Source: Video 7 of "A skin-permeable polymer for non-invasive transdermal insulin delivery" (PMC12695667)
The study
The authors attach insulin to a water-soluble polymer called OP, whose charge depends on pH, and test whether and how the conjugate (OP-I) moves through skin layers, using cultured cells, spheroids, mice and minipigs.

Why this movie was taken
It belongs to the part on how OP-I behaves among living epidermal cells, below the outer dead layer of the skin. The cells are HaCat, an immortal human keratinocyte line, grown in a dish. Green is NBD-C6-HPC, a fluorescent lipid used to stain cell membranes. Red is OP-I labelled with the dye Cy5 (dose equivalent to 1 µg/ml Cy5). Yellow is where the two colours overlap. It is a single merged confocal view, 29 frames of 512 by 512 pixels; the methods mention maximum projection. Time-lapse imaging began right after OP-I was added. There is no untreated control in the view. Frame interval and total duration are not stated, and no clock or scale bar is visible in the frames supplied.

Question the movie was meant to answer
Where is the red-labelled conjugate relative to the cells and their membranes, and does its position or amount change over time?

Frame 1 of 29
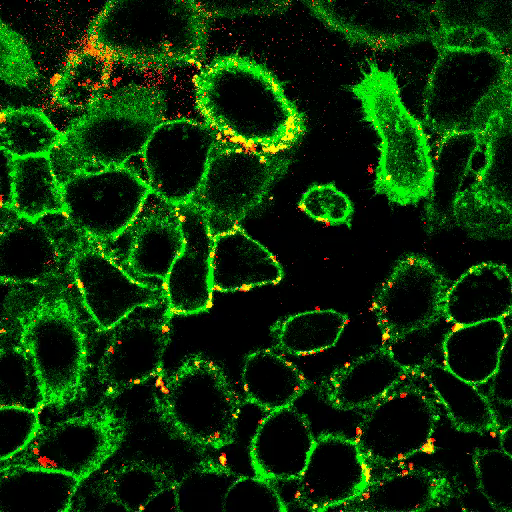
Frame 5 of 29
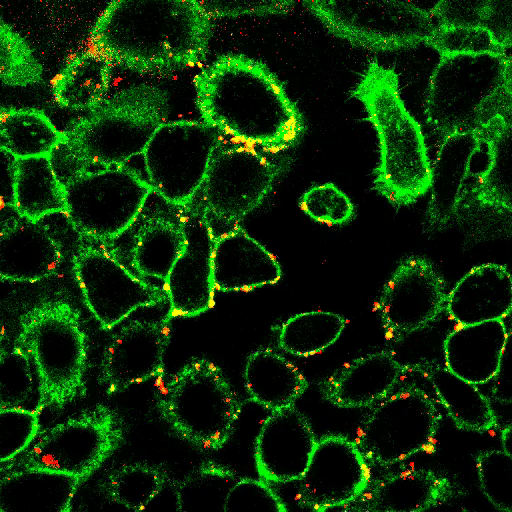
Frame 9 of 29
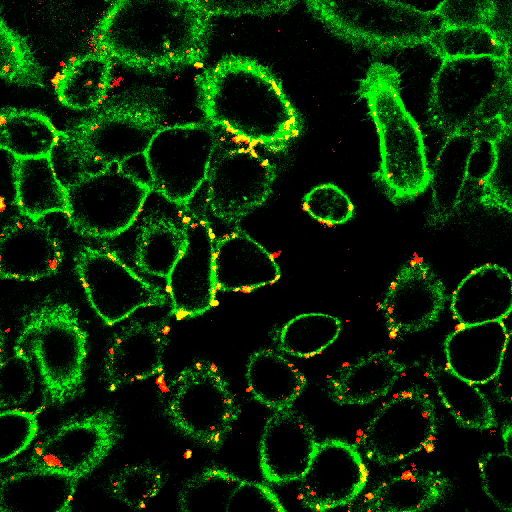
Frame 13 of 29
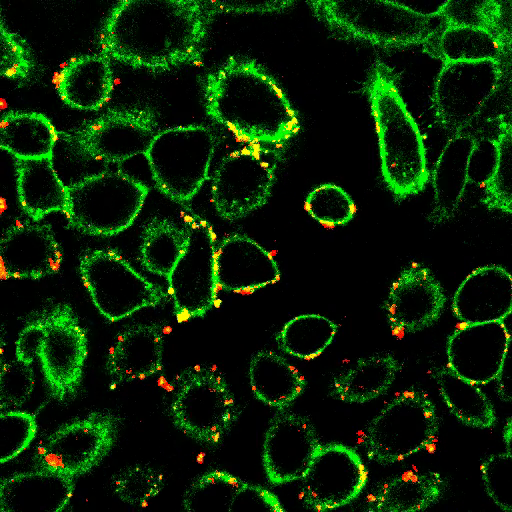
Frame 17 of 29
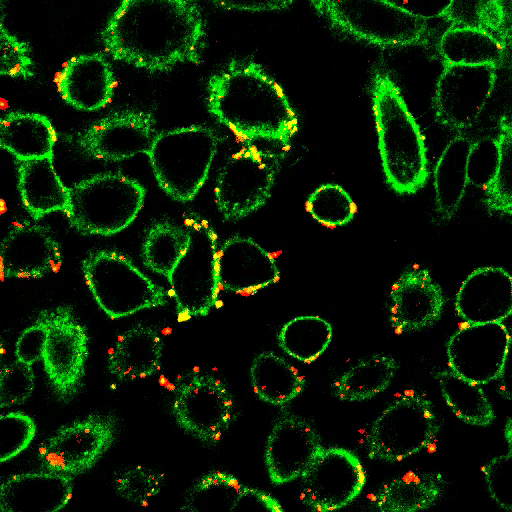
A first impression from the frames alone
One cell loads OP-I at one contact but barely at the other. Frames: the side facing the triangular cell carries a nearly continuous beaded OP-I deposit overlapping NBD-C6-HPC, and it becomes denser. The opposite side, a bright lipid-stained contact with the small granular cell, keeps only isolated puncta. Both are edges of one cell in one section, so focus or total lipid alone does not easily explain the difference. Inference: something local decides binding, such as contact tightness, access from the medium, surface charge, glycocalyx or the neighbour's own membrane. The loaded side lies nearer the large cell-free gap, so access is the simplest explanation. The notes compare whole cells, not two faces of one cell.

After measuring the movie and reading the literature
One cell's uneven insulin-polymer coating: ordinary patchiness
One cultured skin cell carries up to about three times more labelled insulin-polymer along one neighbour's border than along another's, but most cells in this dish are just as patchy and the movie does not show what causes it.

The decisive test of a local or neighbour cause cannot be made from this movie: it has no z-stack, access tracer, junction marker or surface-charge probe. The tests that could be run did not establish a rule.

What is seen: a narrow keratinocyte carries more OP-I where it meets a triangular cell than where it meets a small granular cell. Per unit lipid stain the difference exceeds one in 29 of 29 frames, 1.26-fold at the start and mostly 2- to 3-fold from frame 6, while lipid stain differs by only 1.1- to 1.4-fold. This is one cell with persistent clumps, so it counts as one event. The border fills in over time, but red in a larger surrounding box stays flat while an arm of the triangular cell retracts. Compaction of existing deposit is therefore as good a reading as new binding, within the limits set by saturation.

Is it unusual? No. Among 22 outlined cells, the narrow cell's largest imbalance between opposite arcs (2.4-fold) is mid-range; others reach 5- to 10-fold. Discrete clumps on unequally loaded cells suffice.

What sets the direction? Access may matter broadly: shared borders carried less OP-I than unshared membrane in 12 of 13 and 15 of 18 cells. But two gap-facing edges of the triangular cell differ strongly. The reader also listed the neighbour's own membrane. For this cell it fits well in frame 15: the triangular cell is loaded, the granular cell is not, and simple averaging predicts 0.46 and 0.22 against 0.44 and 0.20 measured. The deposit also lies toward the triangular cell in all frames, without a channel shift. Elsewhere the idea falters. The more loaded neighbour gave the more loaded border in 4 of 6 comparisons in frame 5 and 1 of 2 in frames 13, 15 and 17; deposits lay toward the more loaded cell in 3 of 9 to 8 of 10 contacts; and averaging over-predicted 8 of 9 borders in frame 5, including this one. The cross-field correlation is weak without this cell. Neighbour load is thus an inference for one cell, not a finding.

The authors call these images maximum projections, so 'one section' is unsafe. The paper shows this field and claims hopping between cells, but compares neither faces nor neighbours. The nearest outside work relates whole-cell particle uptake to accessible surface.

Verdict: the observation is confirmed, ordinary for this dish, and its cause is undetermined.

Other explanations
1. Neighbour's load sets the contact's load (about 35% that it contributes here; compatible with patchiness). Against first: the more loaded neighbour gave the more loaded contact in 4 of 6 within-cell comparisons in frame 5 and 1 of 2 in each of frames 13, 15 and 17 (narrow agrees, rt2 disagrees); frame 5 includes narrow tri versus c12, which disagrees. Deposit lay toward the more loaded cell in 3 of 9, 4 of 9, 7 of 10 and 8 of 10 contacts (frames 5, 13, 15, 17), i.e. no consistent result, with noise at nearly empty contacts (frame 19 output was cut off). The averaging prediction was too high in 8 of 9 contacts in frame 5, including the right contact (0.26 against 0.35), and clearly too high in 7 of 10 in frame 15. For: across contacts load tracks the pair's mean, rho 0.73 (n=9) and 0.82 (n=10), but 0.55-0.76 with membrane over 15 px away and 0.29-0.89, mostly not significant, without the narrow cell. Contacts share cells and are not independent.
2. Access from the cell-free gap (about 20% as main cause here; plausible background factor). For: contacts carry less than unshared membrane in 12 of 13 cells (frame 5) and 15 of 18 (frame 15), and load falls far from the gap in frame 15 (0.30 at 6-10 px, 0.12 beyond 80 px), though not smoothly in frame 5. Against: two gap-facing edges of the triangular cell differ, 0.23-0.51 against 0.52-0.90; the narrow cell's short lower-left edge, between puncta, is 0.08-0.15. No tracer test is possible.
3. Projection and rounding (about 10% as main cause; contributes to thickening). Authors say Fig. 5d is maximum projection; their sketch shows optical slabs, so depth is ambiguous. No z-stack to test.
4. Junction-specific binding or tight contact (about 3%): contacts are usually depleted; contact load does not follow green (rho 0.0, -0.10). No junction, charge or glycocalyx marker.
5. Bleed-through, channel shift or noise (about 2%): bright green left edge is not red; no channel shift.

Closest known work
Nearest: PMC12695667 (opened; source), same cells and conjugate, patchy membrane puncta and contact-dependent transfer. Left as new: only the per-face measurement on one cell. PMC12075422 (opened, passages): A549 cells, Cy5 silica particles; uptake tracks accessible free surface and is about 50% higher in sparse regions. Same access idea; differs in particle and in measuring whole cells. PMC9036005 (opened, passages): related polymer micelles bind membranes and pass between cells by transcytosis; no face comparison. PMC12301002 (opened, passages): review of reversible phospholipid binding; no face comparison. Not opened, abstract openings only: PMC12439973 (virus docks at heparan sulphate clusters) and PMC10308952 (junctions limit access to a keratinocyte receptor); leads, not tests.

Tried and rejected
Lipid amount: green differs only 1.1-1.4 fold. Channel shift: none. Uniqueness of the cell: mid-range of 22. Contacts as preferred sites: depleted in 12 of 13 and 15 of 18 cells. Neighbour rule: tested within cells and by side, not established. One script failed on syntax. Video 6 cannot test it. Searches found no per-contact report for this polymer; not proof of absence.

